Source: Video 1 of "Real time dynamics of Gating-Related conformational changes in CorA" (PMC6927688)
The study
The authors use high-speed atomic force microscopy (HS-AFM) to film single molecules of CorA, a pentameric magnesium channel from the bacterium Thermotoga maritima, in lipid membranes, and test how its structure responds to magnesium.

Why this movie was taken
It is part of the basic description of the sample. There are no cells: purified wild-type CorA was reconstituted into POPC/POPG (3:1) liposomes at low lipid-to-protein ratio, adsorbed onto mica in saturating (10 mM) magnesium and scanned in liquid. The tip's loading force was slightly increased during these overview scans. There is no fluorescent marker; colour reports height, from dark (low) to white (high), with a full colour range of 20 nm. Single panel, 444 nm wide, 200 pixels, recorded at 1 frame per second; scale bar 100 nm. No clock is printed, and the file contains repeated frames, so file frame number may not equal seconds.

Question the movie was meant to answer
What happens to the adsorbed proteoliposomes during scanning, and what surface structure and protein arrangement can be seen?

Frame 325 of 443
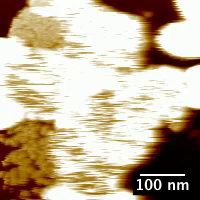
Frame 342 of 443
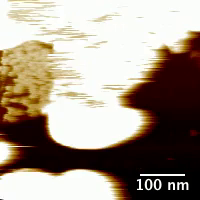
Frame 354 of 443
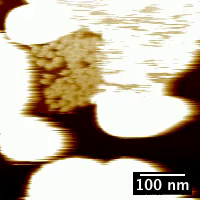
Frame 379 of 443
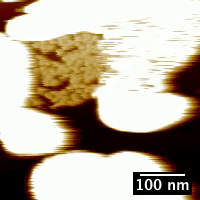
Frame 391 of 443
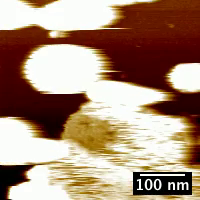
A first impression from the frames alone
Flat sheets become tall and streaky again while adjoining patches stay in range. SEEN: the cluster sheet is mostly flat at 301 but largely saturated by 313-325, while both patches stay resolved and a small lobe at the sheet edge stays at sheet height for a few scans. The lower sheet is much flatter at 259 than at 408-439, though it was out of view for most of that interval; its patch stayed flat. Trailing smears lengthen over the same period. INFERENCE: besides loose debris, the sheet itself may lift or buckle off the mica, or be a collapsed double membrane pressed flat by the tip and rebounding when load or tracking relaxes. Patches would then be well-adhered single bilayers. Patches mostly lie upstream of tall material, so a tracking artefact must be excluded.

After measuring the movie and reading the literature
Protein sheets turn tall and streaky, patches don't
In one movie, three flattened CorA protein sheets came to look taller and streakier while the four patches beside them stayed flat, starting when the microscope tip began following the surface less tightly; the sheets may be held loosely, but tip force was not recorded, so the cause is untested.

What cannot be tested comes first: tip load is not recorded, only one scan direction is shown, and nobody washed the sample or cycled the setpoint. The cause below is therefore inference.

When CorA vesicles open, a broad lattice sheet shows the periplasmic face and a smaller patch with mobile molecules shows the intracellular face. The paper draws one membrane in two orientations, the sheet raised on its intracellular domains, both about 12 nm high.

The observation holds. Three of three comparable sheets became streakier and four of four adjoining patches did not. Only the cluster sheet is watched through the change, between the scans beginning at f306 and f312: its middle goes from 0 to 41% saturated. In lines where the sheet is over 30% saturated, the patch stays at or below 5% in 203 of 209.

Tracking changed as well. Trails behind tall objects, 7-8 px for most of f120-282, are 13-16 px in nearly every scan from f318. A lower load would fit: counted vesicle openings were 5 of 58 object-scans at f54-305 and 1 of 68 from f312. That is weak, because vesicles are counted repeatedly and the late event was not checked. Methods says drive and setpoint were continuously adapted.

Tracking alone seems insufficient. One patch immediately downstream of a tall vesicle recovers within 8-16 px in five of five scans. In the middle region bright runs become more numerous as well as longer and are nearly symmetric. Yet other regions do show the slow fall of parachuting, and in the upper region runs merge rather than multiply.

Several results go against a simple load-and-lift story. Upper-region streaks were rising before the jump. Sheets at f76-113 grew streakier with time, as debris would cause. The isolated upper sheet is only mildly streaky at the same trail length. The paper's periplasmic lattice was imaged cleanly for minutes.

The double-membrane idea is not favoured: flat sheets are only somewhat higher than patches. Rebound survives at one site, tall at f288-294, flat at f300-306 and a dome from f318; a new vesicle landing there is as likely.

Load-dependent vesicle height and recovery are known, and so is parachuting. Fig. 1a already displays the streak contrast. What is left is a modest new case: sheet and patch of one opened membrane responding differently in the same scan lines. It is mainly a caution that apparent sheet flatness may depend on imaging conditions. A setpoint cycle with trace and retrace on one pair would decide.

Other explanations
1. Pure tracking artefact, about 0.2 as sole cause, near-certain contributor. For: trails double in the same scan; left and lower regions show fast-rise, slow-fall skew (+0.5 to +1.1 at f324-336), and upper-region runs merge rather than multiply. Against: the patch downstream of a vesicle stays resolved; middle-region runs become more numerous as well as longer, with skew only 0.2-0.3.
2. Loose lipid or protein debris on the sheet face, about 0.2, may coexist. For: streak positions correlate poorly scan to scan (mostly 0-0.4); streaks were growing before the jump and at f76-113. Against: it spares patches in 203 of 209 lines and would have to spread within one displayed step.
3. Collapsed double membrane pressed flat and rebounding, about 0.1 for whole sheets. For: the one tall-flat-tall site. Against: when flat, sheet and patch differ little (f306 medians: lower 304 vs 257, upper 617 streaky vs 517; the sheet is somewhat higher in both); the paper measures about 12 nm for both, as one bilayer plus one domain layer should be.
4. New vesicles landing at the margins: about even for the domes; does not explain the streaky interior. New vesicles do appear between scans (f198).
5. Tip contamination: unlikely; particles on the patch stay sharp at f342-381.

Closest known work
Nearest: PMC7396484 (opened, passages), AFM protocol for vesicles: a slight increase in imaging force deforms vesicles, and they often regain shape after wall-to-wall indentation. Same: load-dependent height and recovery. Different: intact vesicles. Left as new: only the contrast between sheet and patch of an opened channel membrane in the same scan lines.
PMC11821051 (opened, passages): parachuting on falling edges; explains the trails, no membranes.
PMC6162275 (opened, passages): SthK membranes on mica in both orientations; no such change in the passages read.
Searches in checks returned no paper describing this contrast; they cover titles and abstracts only.

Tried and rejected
Lattice persistence by Fourier analysis: the peak does not separate lattice from streak noise. Minimum projection to find a sheet floor: still streak-contaminated; three of four regions did not return to their flat level, which goes against pure brief excursions but is not decisive. Vesicle opening as a load proxy: right direction, too few independent vesicles. Video 3 shows right-edge trailing but no flat-to-tall change by eye; Video 2's fields and 5 nm range cannot test it. Video 7 was not examined.

